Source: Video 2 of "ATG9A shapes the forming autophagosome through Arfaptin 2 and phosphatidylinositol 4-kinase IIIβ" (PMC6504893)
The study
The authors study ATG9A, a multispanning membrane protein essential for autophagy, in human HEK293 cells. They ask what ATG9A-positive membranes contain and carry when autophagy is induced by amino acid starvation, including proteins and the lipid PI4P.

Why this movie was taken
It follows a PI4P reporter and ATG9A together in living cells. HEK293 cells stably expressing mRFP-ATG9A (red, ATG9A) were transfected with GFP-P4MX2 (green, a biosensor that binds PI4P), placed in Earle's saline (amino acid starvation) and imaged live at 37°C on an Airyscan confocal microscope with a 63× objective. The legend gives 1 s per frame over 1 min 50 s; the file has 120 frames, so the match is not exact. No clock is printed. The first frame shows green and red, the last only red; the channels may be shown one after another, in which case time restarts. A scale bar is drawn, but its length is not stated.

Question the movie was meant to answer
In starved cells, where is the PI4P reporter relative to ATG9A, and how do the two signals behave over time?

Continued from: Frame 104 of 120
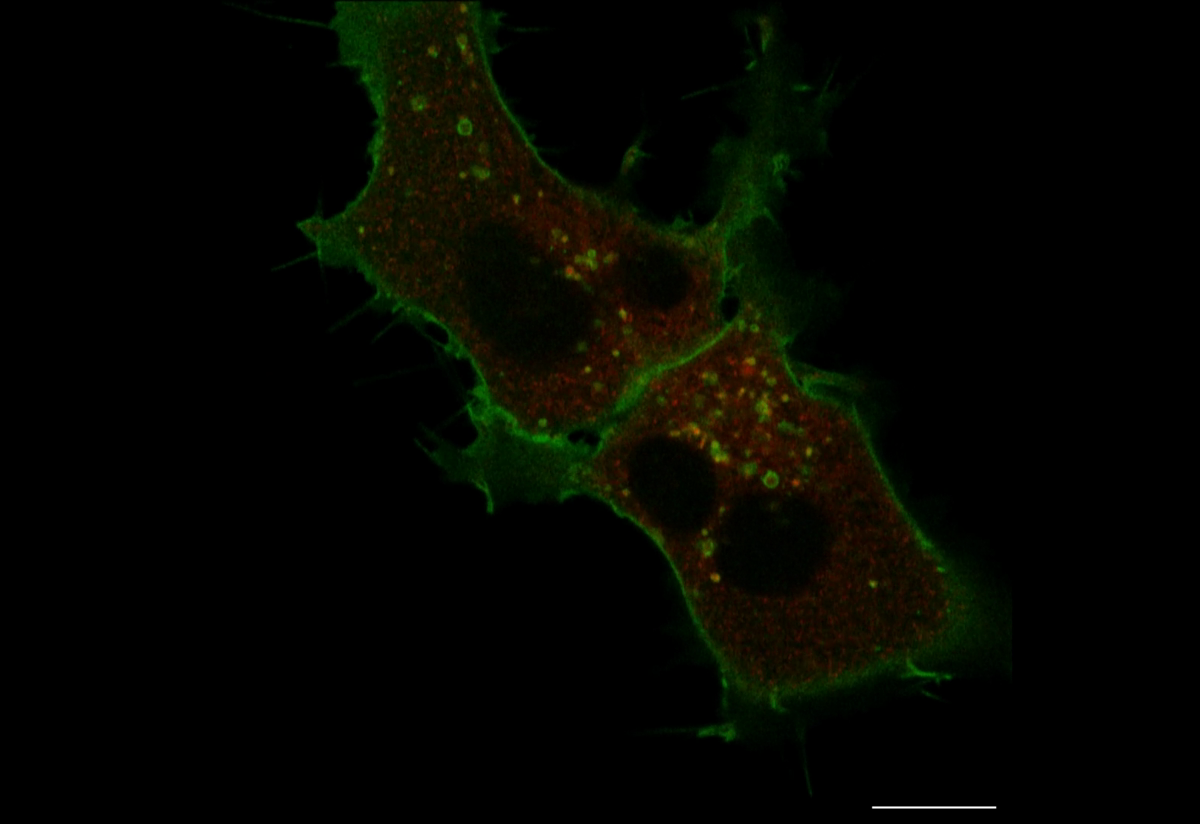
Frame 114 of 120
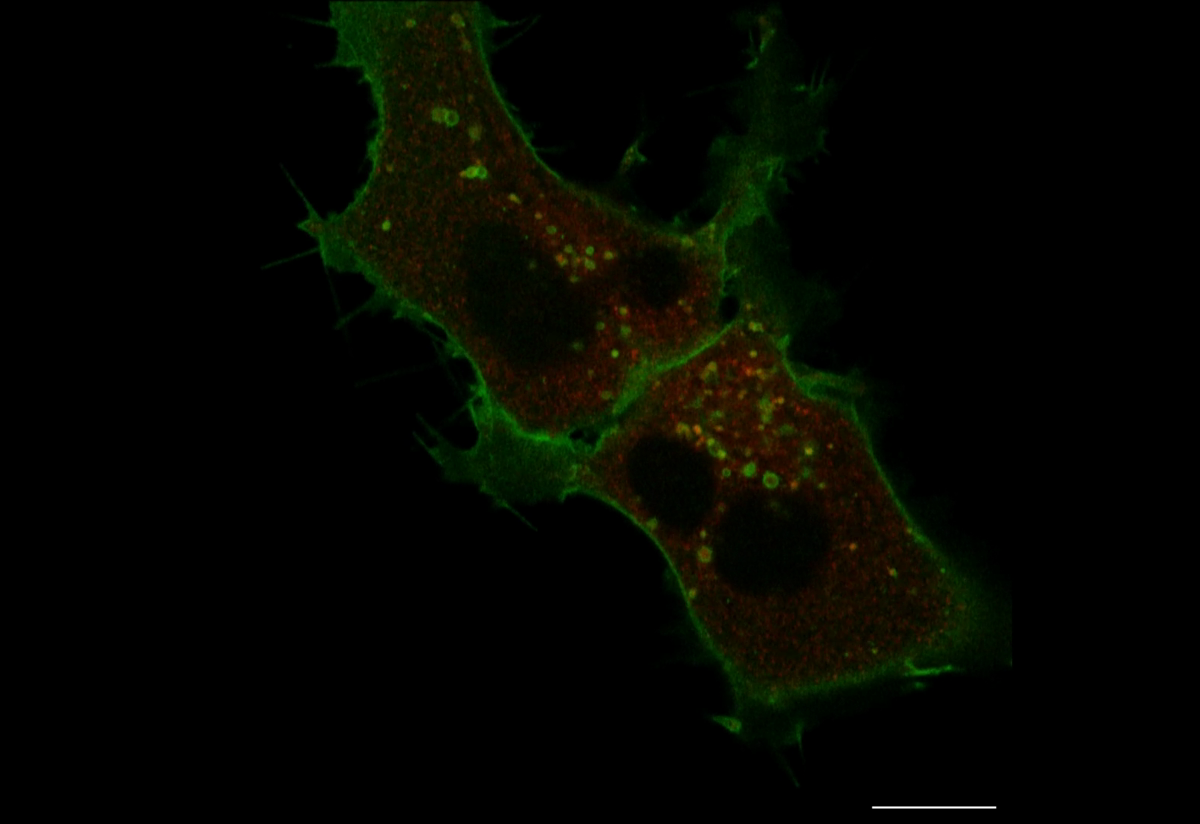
The two large P4MX2 bodies in the upper cell's broad extension come back together within about five seconds, so their parting was not permanent. One keeps a sharp rim, while the other stays diffuse, disappears for about two seconds where they meet, and reappears on the same side. They therefore probably lie at different depths, overlapping or touching without visible fusion.

Above the large nucleus, the blurred remnant sharpens within two seconds into adjoining P4MX2 rims, and an ATG9A-rich patch then appears against them. The speed again favours return to focus over new PI4P synthesis. Toward the smaller nucleus, the crowded cluster loosens into several small bodies, many carrying both markers.

To the other side of the large nucleus, a small P4MX2-bearing body runs toward the cell edge over the last three seconds, probably by motor transport.

Between the lower cell's nuclei, the small ATG9A-rich body disappears in the last two seconds while still well clear of the larger body, so it more likely left focus than fused. The larger body's rim becomes clearer with ATG9A inside.

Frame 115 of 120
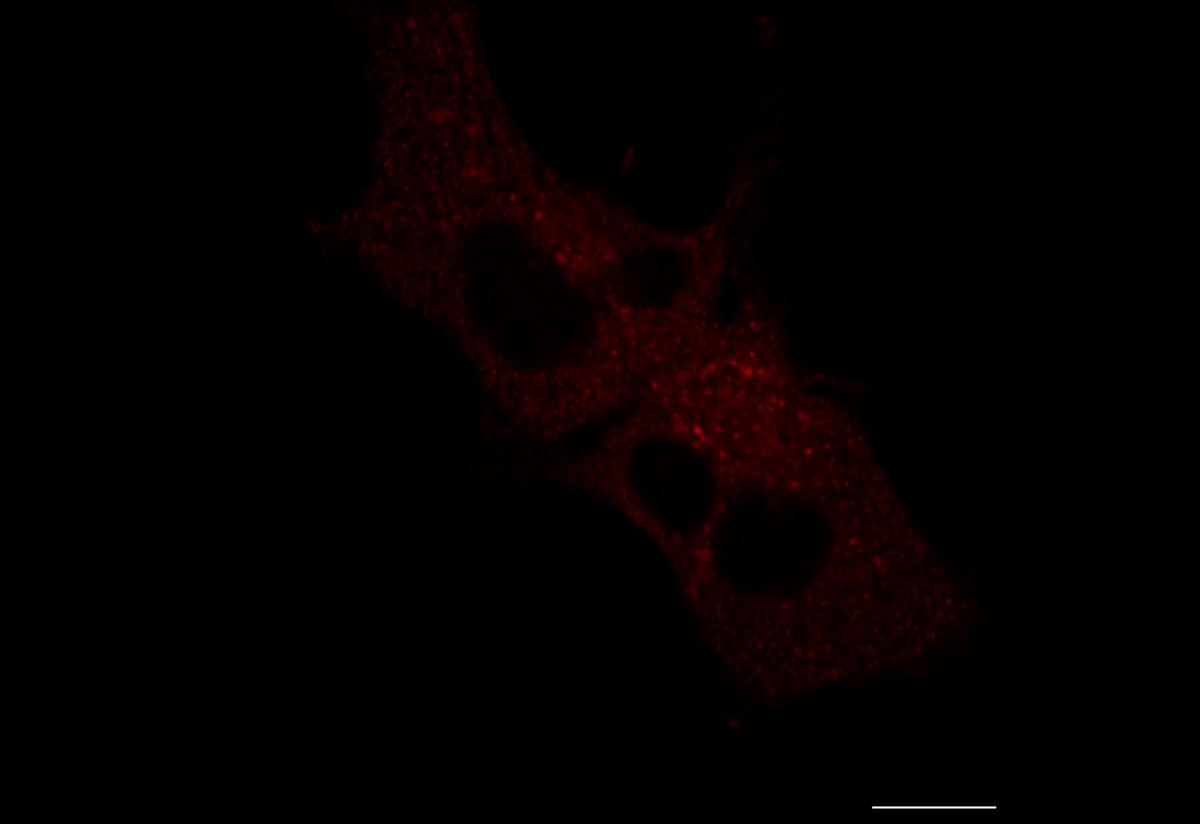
The ATG9A network carries on unchanged, and there is no evidence that the cells have lost PI4P. P4MX2 disappears from the plasma membrane, filopodia and every organelle within one frame, so this is almost certainly the channel dropping out rather than lipid turnover; ATG9A meanwhile continues from the previous frame without a jump.

Seen alone, ATG9A lies mostly in fine puncta throughout the cytoplasm, denser beside the nuclei, with little outline at the cell surface. Bright ATG9A spots persist above the lower cell's smaller nucleus, in the upper cell's cluster between the nuclei and on the body between the lower nuclei, all places where P4MX2 bodies were just seen. These spots hold their brightness without P4MX2, so the overlap was not simply P4MX2 signal appearing in the ATG9A channel. Near the cell border, the lower cell shows a short ATG9A-rich arc, made of the patch that has stood there for about half a minute and a row of neighbouring puncta.

The largest P4MX2 rims have no equally strong ATG9A counterpart. ATG9A thus sits on many PI4P compartments but unevenly, and most of it remains in small vesicles.

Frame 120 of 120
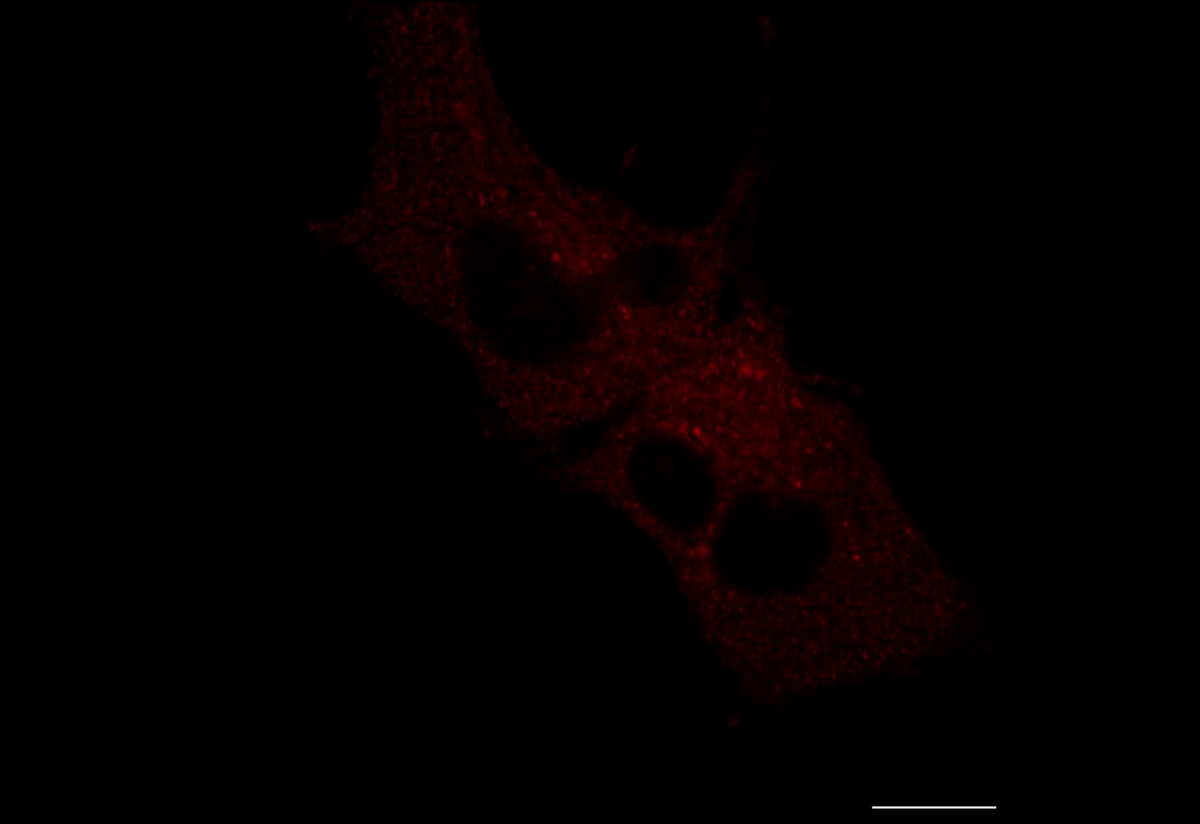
ATG9A vesicles keep reshuffling within seconds, while a few ATG9A-rich sites hold their place. The short arc in the lower cell near the cell border loses its curved outline over about two to three seconds as the neighbouring puncta scatter, leaving the compact bright patch at one end. That patch has now kept its position and brightness for more than half a minute, so the arc was a passing arrangement of vesicles around a longer-lived membrane. A Golgi-like, recycling or autophagic element would all fit; this movie has no marker to tell them apart.

Likewise, the bright spot above the lower cell's smaller nucleus and the patch between its nuclei persist throughout, perhaps because these membranes are tethered or larger. Fine puncta elsewhere change position too much between frames to be followed individually, as expected for small, mobile vesicles sampled once per second.

Without P4MX2, these last seconds cannot show whether the stable sites carry PI4P. They show no collapse or mass redistribution of ATG9A.

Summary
In these starved cells, PI4P marks the plasma membrane, filopodia and mobile internal compartments, while ATG9A sits mostly in fine cytoplasmic vesicles, with a smaller share on or beside the PI4P compartments. About two thirds of the P4MX2 bodies carry ATG9A above chance, but only about one in seven ATG9A puncta lies on such a body. This layout holds for about 113 s, so the PI4P pattern is near steady state; cell-wide ATG9A signal falls gradually by about a quarter, as expected from bleaching. The organelles themselves keep moving. From 0 to 13 s, a double-positive body leaves the lower cell's edge with both signals; it later settles between the nuclei. A small double-positive body runs along the upper nucleus at about 10–15 s, returns, and runs again at about 40–47 s, probably by motor transport. Between about 43 and 48 s, an ATG9A-rich body touches a P4MX2 ring and leaves. An ATG9A-rich ring appears at about 52 s, opens into a curl, collapses by about 65 s and is gone by about 70 s without visibly gaining PI4P. From about 90 to 113 s, two large P4MX2 bodies separate and come together again without visible fusion. P4MX2 drops out at about 114 s, almost certainly because the channel ends; the remaining ATG9A frames show vesicles reshuffling but no collapse.

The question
Partly answered. P4MX2 overlaps ATG9A on many internal compartments, often as a rim with ATG9A on or inside it (frames 1, 44, 74). Some carry both signals as they move (frames 1–14, 25–28), which favours shared membrane, and their ATG9A spots keep their brightness when P4MX2 drops out, so the overlap is not simply P4MX2 signal appearing in the ATG9A channel. The overlap is incomplete: the plasma membrane and some rims have PI4P with little ATG9A, whereas most fine puncta, the curl (frames 53–65) and two lasting patches in the lower cell have ATG9A with little P4MX2. Contacts are often brief. The movie cannot show whether ATG9A delivers PI4P or its kinases, whether small vesicles hold PI4P below detection, or whether starvation causes the pattern, since there is no fed control or autophagosome marker.

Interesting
1. Compartments meet repeatedly without visibly merging (frames 44–49, 77–89, 104–114). They may be tethered, or exchange small amounts by kiss-and-run, but some apparent contacts may be overlap at different depths. I am moderately sure of the close meetings, less of true contact or the absence of fusion. Fast volumetric imaging with LAMP1 or RAB7 and a photoactivatable membrane cargo would test it.

2. ATG9A-rich structures with little P4MX2 come in short-lived and lasting forms. The upper cell's ring and curl lasts about 12 s, whereas two patches in the lower cell hold their places for about 70 s (from the start) and more than 35 s (from about 82 s to the end). They could be recycling, Golgi-like or early autophagic membranes. I am fairly sure of the lifetimes in this focal plane, but not of their identity. RAB11, TGN46, WIPI2 or ATG13 markers and correlative electron microscopy would distinguish them.

3. Large bodies look more P4MX2-dominated late than early (frames 1 and 114). ATG9A on the bodies falls by about 40% while their P4MX2 does not fall. Bleaching, judged from the whole cell, accounts for roughly 28%; relative to its surroundings, body ATG9A falls only about a fifth, mostly in the first minute, and the fraction of bodies carrying ATG9A falls slightly, from about 0.7 to 0.6. ATG9A may leave them as they mature, but focus or image sharpness could explain the remainder; my confidence is low. Tracking single bodies in volume, with bleaching correction and fed controls, would test it, and PI4-kinase inhibition would show whether ATG9A's departure depends on PI4P.

